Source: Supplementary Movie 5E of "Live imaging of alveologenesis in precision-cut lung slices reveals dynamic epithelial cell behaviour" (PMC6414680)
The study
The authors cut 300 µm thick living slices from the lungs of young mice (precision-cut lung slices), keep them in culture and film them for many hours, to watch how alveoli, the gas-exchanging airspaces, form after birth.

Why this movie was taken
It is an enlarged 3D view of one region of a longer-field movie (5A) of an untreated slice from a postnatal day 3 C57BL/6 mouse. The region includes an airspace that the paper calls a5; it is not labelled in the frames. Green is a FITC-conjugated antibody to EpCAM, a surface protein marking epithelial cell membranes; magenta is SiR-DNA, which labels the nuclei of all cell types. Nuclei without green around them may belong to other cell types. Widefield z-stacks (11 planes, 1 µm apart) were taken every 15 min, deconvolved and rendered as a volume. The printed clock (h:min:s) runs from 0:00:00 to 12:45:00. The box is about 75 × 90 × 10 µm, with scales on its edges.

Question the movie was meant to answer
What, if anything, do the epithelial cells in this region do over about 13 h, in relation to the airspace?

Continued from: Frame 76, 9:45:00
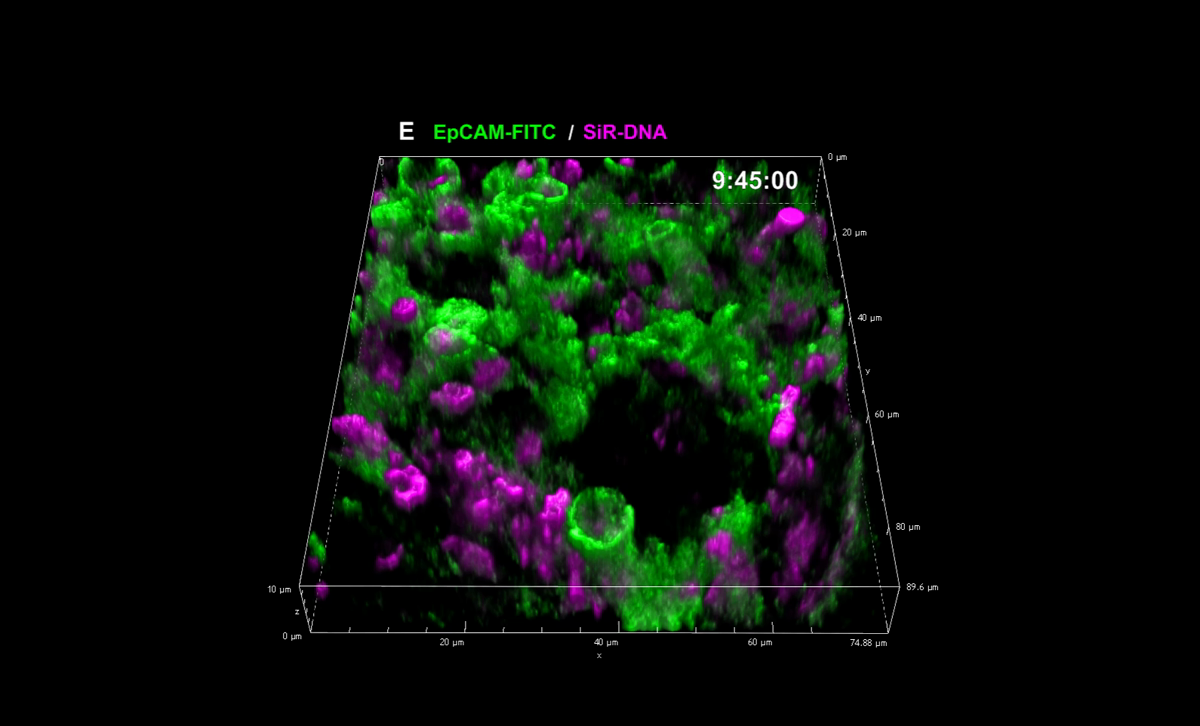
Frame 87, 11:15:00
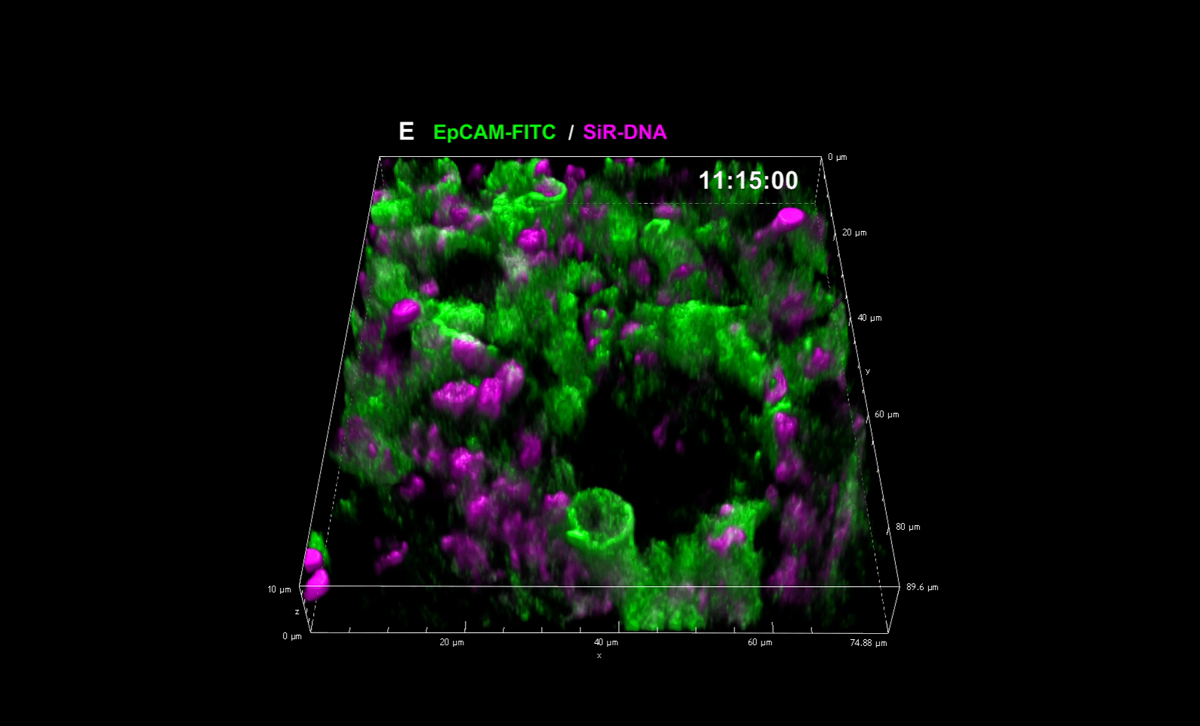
Two EpCAM-bordered cells now lie side by side far left of the airspace, and the lower one changes most. Its ring encloses a nucleus until about 10:30 while the cap of the bright upper cell persists above it. By 11:00 to 11:15 the ring has given way to a slanting EpCAM edge, and a nucleus lies just outside that edge, displaced a few micrometres toward the airspace. The cell may be changing shape, but a neighbour's nucleus may have replaced its own in the volume.

Just below, a blurred nucleus without an EpCAM border stretches by 10:15 and resolves into two adjacent bodies by 11:00. Division is possible, but no condensed mitotic plate appears, and two overlapping cells coming into focus would look the same. The ring-shaped nucleus farther toward the lower left fades away, consistent with migration, depth change or loss of dye.

On the right flank, EpCAM separates two nuclear bodies from about 10:45, so the pinched nucleus I linked to a squeezing leukocyte was probably two neighbouring cells. The flank below them still lacks a continuous lining. The upper lining forms a smoother, broad arch, but has cycled this way before. The type 2 cell stays anchored as a round, open ring, its nucleus no longer visible, and the airspace stays open.

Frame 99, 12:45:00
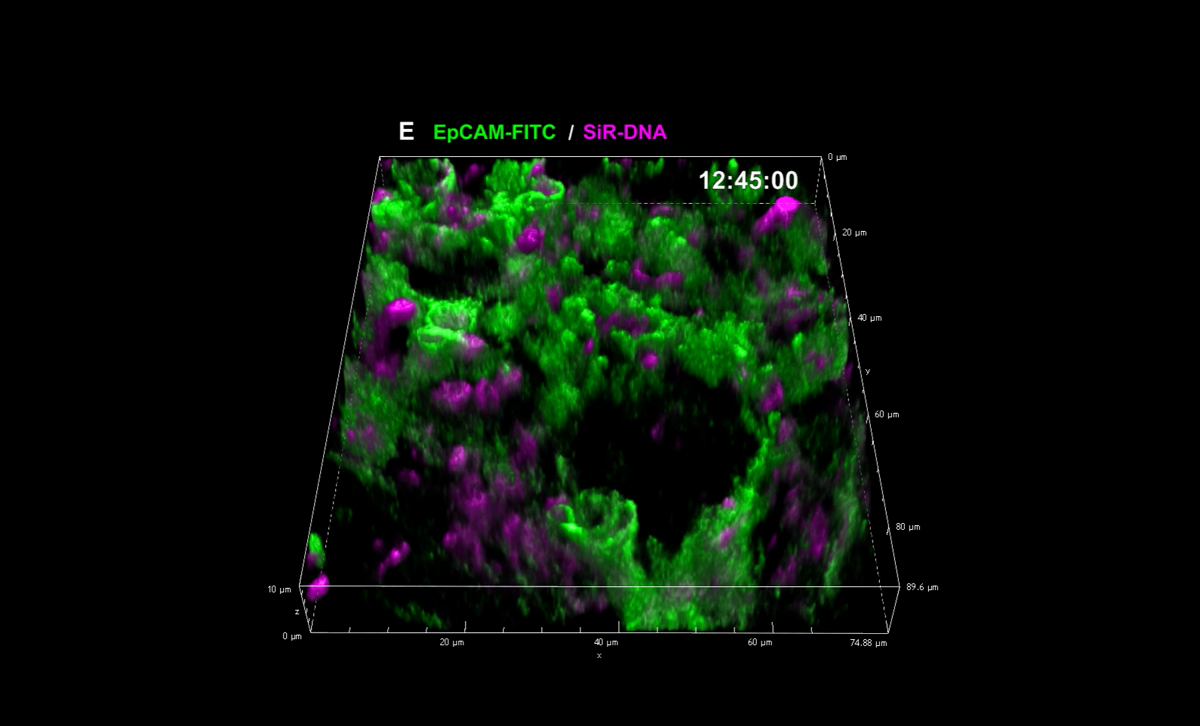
The right flank of the airspace is relined for a second time, again in an order that fits an epithelial cell extending along a wall. From the EpCAM bridge between the two nuclei, a short strand appears by 11:30, lengthens downward by 11:45, and joins the lower right epithelium by 12:15, covering about 15 µm in roughly an hour, then broadens into a band. A thin cell or process may be spreading over the EpCAM-unbordered cells beneath. The nuclear fragments in the airspace barely move, so sideways drift cannot explain it. A similar link formed here by 6:15 and was gone by 8:00, so this may be a process that comes and goes, or one thin wall crossing the volume repeatedly.

The lining is less secure elsewhere. The upper band opens around nuclei on its left side at about 12:00, and the left flank above the type 2 cell remains poorly lined. The type 2 cell stays round and ragged-topped, and from 11:30 a small EpCAM-bordered bulge, about 3 µm wide, appears on its outer side; a bleb is possible.

Over nearly 13 h the type 2 cell moves less than 2 µm, close to the 2.5 µm mean net movement reported for epithelial cells in such slices (PMC7658195). Cell edges and linings change, while long-range migration, division and closure are not shown.

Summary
In the newborn lung, epithelium lines each airspace. Compact type 2 cells make surfactant and can renew the lining, thin type 1 cells exchange gas, and capillaries, fibroblasts and leukocytes share the wall behind. At 0:00 the airspace had no continuous EpCAM lining on its upper side. By 1:00 a left-flank epithelial patch had advanced about 7 µm over the opening, islands of EpCAM filled the rest, and by 2:00 to 2:15 one strip closed the airspace off from the space above. By 3:45 this wall looked like a septum, two EpCAM faces around nuclei without EpCAM, and by 5:00 to 6:00 the border was at its most complete. Later the upper wall alternated between thin and thick, and from about 7:00 the left flank was poorly lined. On the right flank an EpCAM strand linked the upper and lower epithelium twice: it grew from 4:15, was complete from 6:15 to 7:15, was gone by 8:00, and reformed from 11:30 to 12:15. A probable type 2 cell stayed within 2 µm of its place, but turned from oval to round by 6:00 and into an open cup from 9:30. The airspace never closed.

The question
The epithelium rearranges around the airspace while cell bodies mostly stay put. The main events are the epithelial bridge across its upper side (0:15 to 2:15) and the repeated extension along its right flank. Both progress in order and neither is sideways drift. Epithelium at the other end of the same slice, in the wider movie, gains no EpCAM while the bridge forms, so a shift of the whole stack or general antibody binding is unlikely. A local tilt or settling of this region in the 10 µm volume is not excluded, and the bridge filled partly from islands, so I cannot say that all of it was newly built. Fading nuclei are weak evidence either way, because SiR-DNA dims across the slice. Other slice imaging found no walls growing in to subdivide airspaces (PMC11949025), so a true septum here would need deeper stacks. Long-range migration, division and lasting closure are not shown.

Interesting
1. The probable type 2 cell loses an adjoining EpCAM strip and rounds up (4:30 to 6:00), then opens at the top (9:30), loses its nuclear signal (by about 10:30) and gains a small bulge (from 11:30). It could be detaching and injured, or be cut by the top of the volume; a flattening toward a type 1 shape is not seen. Low confidence. Deeper stacks with a type 2 lineage reporter and a live/dead stain would test this.

2. Nuclei, most without clear EpCAM borders, stretch, bend and become lobed or ring-shaped in the wall (7:45 to 9:45). Some may belong to leukocytes patrolling or responding to slicing. Moderate confidence that some nuclei deform, low for identity. CD45 or Ly6G labelling with imaging every 1 to 2 min would test this.

3. The right-flank strand forms, is lost and reforms along nearly the same path. An epithelial process could extend and retract, or one thin sheet could cross the volume twice. Moderate confidence in the order of events, low in the cause. Mosaic membrane labelling, fixed landmarks for registration and actomyosin inhibition would separate these.

